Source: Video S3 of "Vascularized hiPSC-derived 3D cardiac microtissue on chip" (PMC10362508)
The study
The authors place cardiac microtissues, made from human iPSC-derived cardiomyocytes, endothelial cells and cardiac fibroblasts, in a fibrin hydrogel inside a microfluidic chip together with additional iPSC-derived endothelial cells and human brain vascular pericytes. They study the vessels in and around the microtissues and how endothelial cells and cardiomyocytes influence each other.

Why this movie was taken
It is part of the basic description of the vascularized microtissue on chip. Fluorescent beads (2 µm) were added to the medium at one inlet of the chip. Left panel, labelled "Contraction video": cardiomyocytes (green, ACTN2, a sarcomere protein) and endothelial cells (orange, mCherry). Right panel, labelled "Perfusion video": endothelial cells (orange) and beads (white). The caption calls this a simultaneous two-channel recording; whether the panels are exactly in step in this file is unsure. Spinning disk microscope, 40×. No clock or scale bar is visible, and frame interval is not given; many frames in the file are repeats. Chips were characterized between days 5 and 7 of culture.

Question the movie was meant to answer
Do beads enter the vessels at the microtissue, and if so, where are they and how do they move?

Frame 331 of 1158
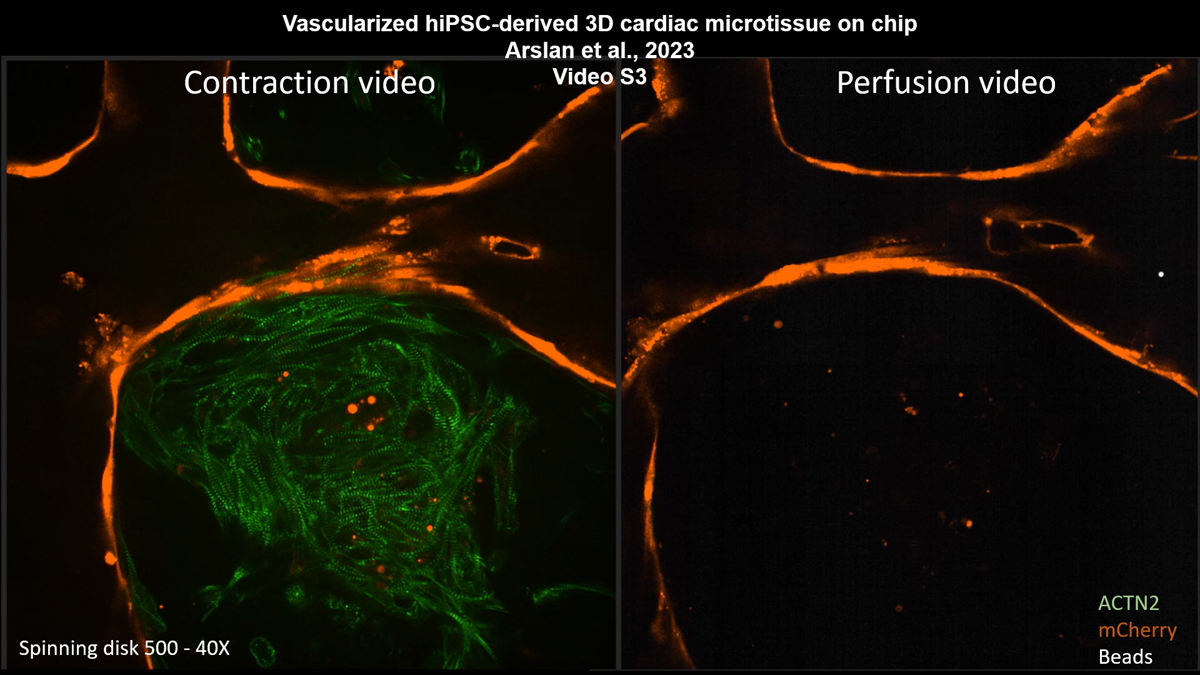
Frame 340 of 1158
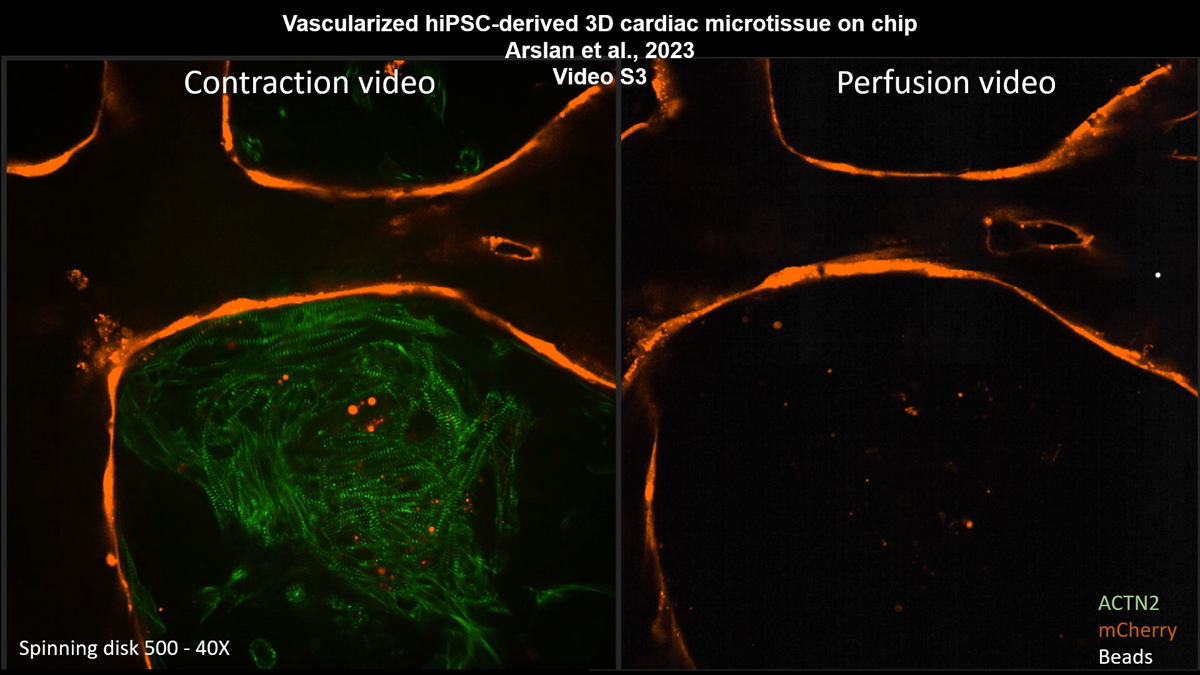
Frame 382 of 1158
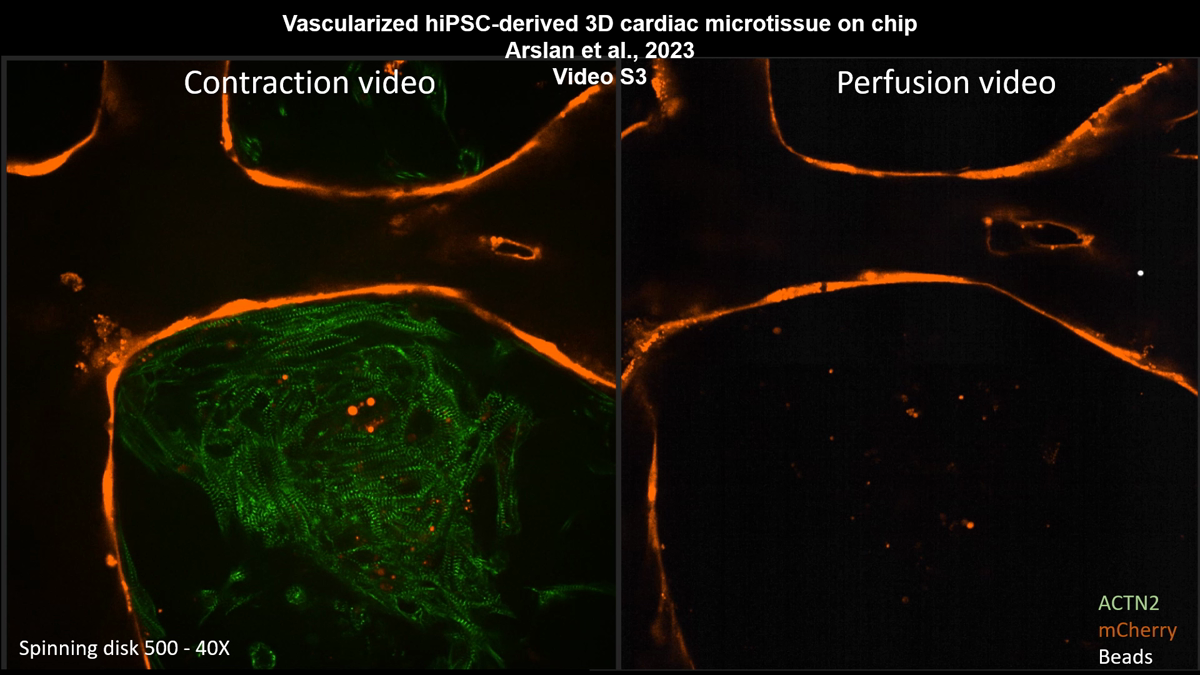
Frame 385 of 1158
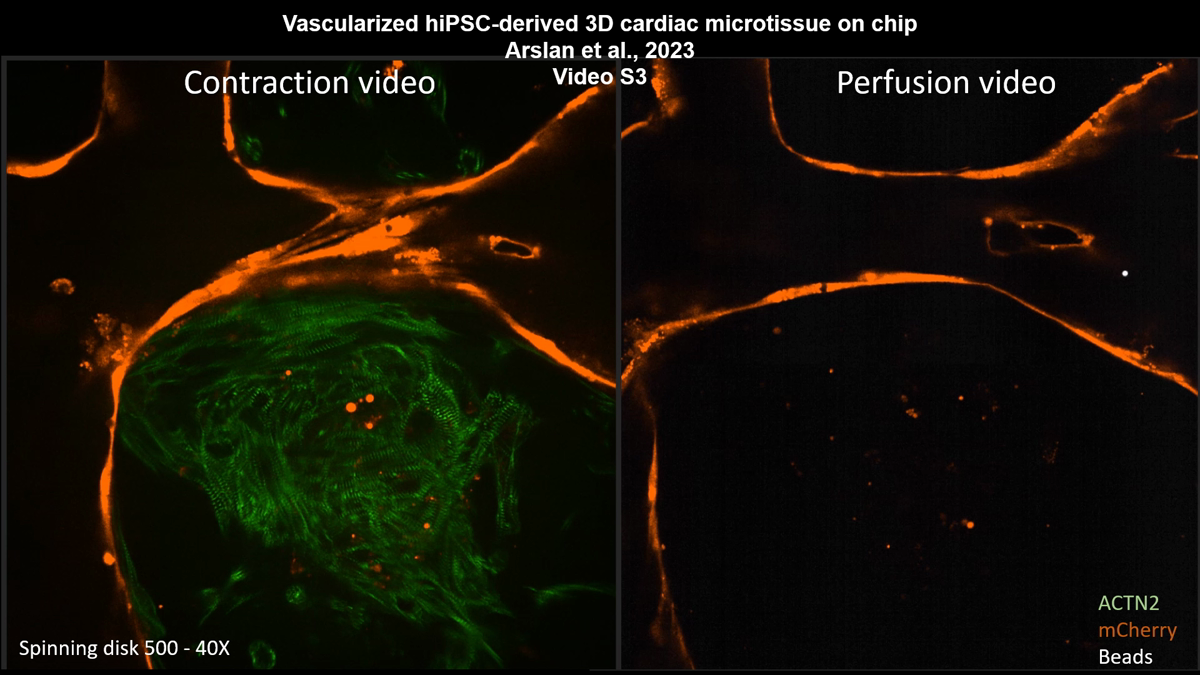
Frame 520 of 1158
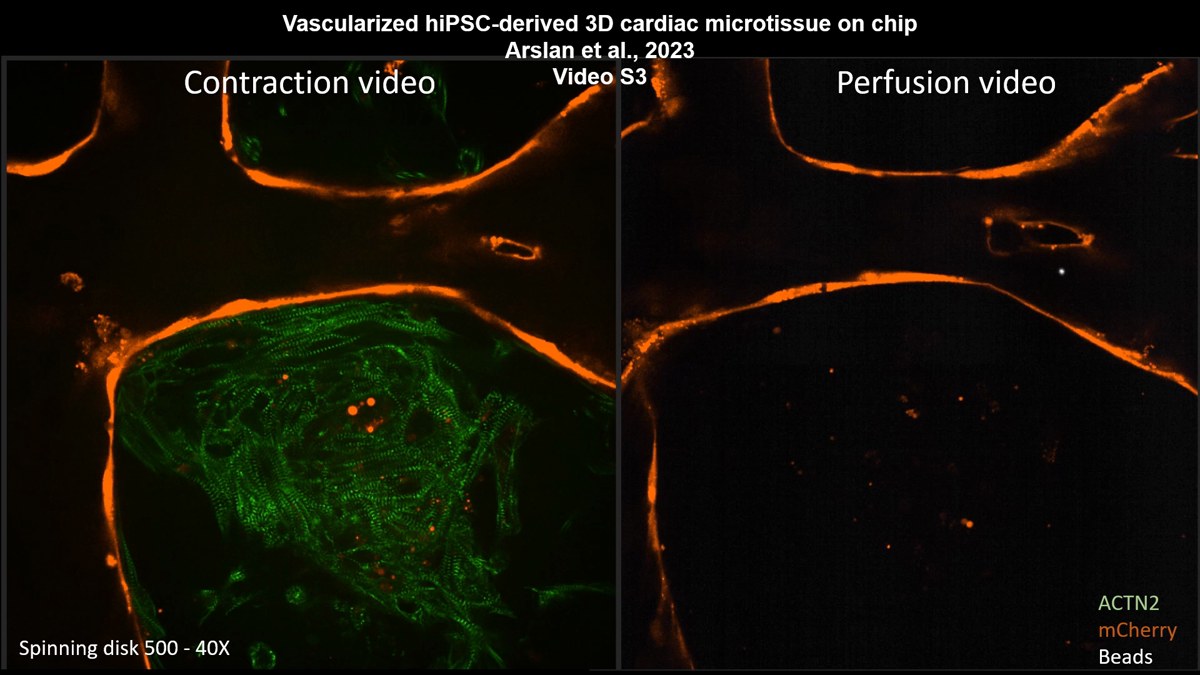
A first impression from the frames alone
The contracting microtissue squeezes its own vessel, as heart muscle squeezes coronary vessels. The frames show the microtissue-side wall moving into the lumen at each beat. The bead goes backward when it lies on the inlet side of the bulge (by 325, and at 560-568). It goes sideways when over the bulge (by 811) and forward when beyond it (by 1027). One bead thus sampled three positions around one squeezing site. In vivo, contracting myocardium compresses its vessels, impeding or reversing inflow while pushing outflow forward; that is established. My inference is that this chip reproduces a small version of it. The background reports perfusion and contraction but no such position-dependent response. Only one bead and about four beats support it.

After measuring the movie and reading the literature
Beating heart tissue pushes vessel fluid both ways
When the lab-grown heart tissue beats, its neighbouring vessel wall bulges inward and a single drifting bead was thrown back twice before the bulge, aside once over it and onward once beyond it; the paper already reports the back-and-forth flow, and one bead cannot prove that position decides the direction.

A large endothelial lumen runs beside a beating cardiac microtissue, and one 2 um bead drifts through it. The first reader saw that its response to a beat depended on where it lay. The pixels bear out the description, but the evidence is one bead and four measurable beats, with no contraction block and no second bead on the other side of the bulge. That must come first.

At 5 of 5 beats the microtissue-side wall moves into the lumen. Re-measured without clipping, its top, ridge and bottom edge all shift by 13-25 px near the bulge and by 0-3 px at the right-hand end, while the opposite wall and the small ring barely move. Between beats the bead advances steadily. It jumps back 21 and 49 px while on the inlet side, moves 28 px sideways and out of focus over the bulge, and leaps forward 69 px beyond it. At the first beat it leaves on its entry side and returns. After both backward jumps it then hurries forward, as refill on relaxation would give. I cannot say how much net transport a beat costs or adds; that number changes sign with the window used.

Video S2 is mixed. Of 6 beats with a bead in or left of the tissue, 2 show clear leftward expulsion with a bead back inside afterwards, 2 are weak or ambiguous, and 2 show forward motion of beads lying further right. That fits a split point, but bead identity across long jumps is inferred. In an outer branch, beads move towards the junction during contraction at 3 beats, so branch geometry also matters.

The likeness to coronary compression is a fair mechanical analogy. In vivo, systole narrows myocardial vessels, can reverse arteriolar inflow and favours venous outflow. This wide channel beside a microtissue does not test it.

The core is not new. The authors write that rhythmic contraction generated bidirectional flow, shown by oscillating beads. Supplementary Figure S1, titled 'Cardiac MTs induce pulsative intra-microvascular flow', draws this bead's path, including the double-back, the spike and the kink. Another group suggested contraction-driven flow in vascularised cardiac spheroids without demonstrating it. What remains unstated in the passages I read is the direction of the jump by position.

I score it as a correct observation whose mechanism is already in the source paper, with a small, thinly supported refinement. The deciding test is many timestamped beads on both sides of one bulge in the same beat, with and without a myosin inhibitor.

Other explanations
1. Direction set by branch geometry, local eddies or by time (changing pressure in the network) rather than by side of the bulge. For: S2 outer branch beads move towards the junction at 3 beats; S3 samples each position once. Against: the sign in S3 flips just across the bulge. Not excluded; about 0.2.
2. Whole-network pressure pulse from beating elsewhere (a second ACTN2-positive tissue faces this lumen). Against: opposite signs on the two sides, though in different beats. About 0.1.
3. Bead carried by gel, wall or stage. Against: structures away from the bulge shift 0-3 px and the wall at most about 25 px, but the bead moves 21-71 px. About 0.02.
4. Display artefact. The left panel loops every ~380 file frames and is out of step with the right, so cross-panel timing is unusable; wall and bead compared here are in one panel. About 0.03.

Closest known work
Nearest: PMC10362508 (source, opened in passages, with figures): same movie, same plotted bead path, states contraction-driven bidirectional flow. Left as new: only the sign of the jump against position (2 back, 1 sideways, 1 forward).
PMC10858047 (opened in passages): vascularised cardiac spheroids on a chip; flow 'may occur in response to repetitive contractions', 'remains to be demonstrated formally'. Same idea, dextran, no bead tracks.
PMC8245389 (opened in passages): review; vessels narrow in systole by up to 30%; retrograde systolic flow in subendocardial arterioles, mainly systolic coronary venous flow. Same principle in vivo.
PMC8919076 (opened in passages): coronary model with retrograde early-systolic arteriolar flow and systole-dominant venular flow.
PMC13204230 (abstract only): myocardial bridging, retrograde flow proximal to the bridge in systole.

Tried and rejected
Withdrawn: near-zero net gain per beat upstream, because it depends on the window. Withdrawn: 'no relaxed step resembles the jumps'; 1 of 43 is larger than the smallest jump, though in the opposite direction. First tracking used the wrong axis and the next ran out of memory; a check is valid, ignoring false positions of brightness about 14-20 when the bead is out of view. Wall edges clipped in checks were re-measured without clipping. The left panel was not used for timing. In S2, static specks at (35,380), (353,393) and (296,417) were excluded; beads were linked by eye because jumps exceed spacing. Searches found no position-resolved chip study.

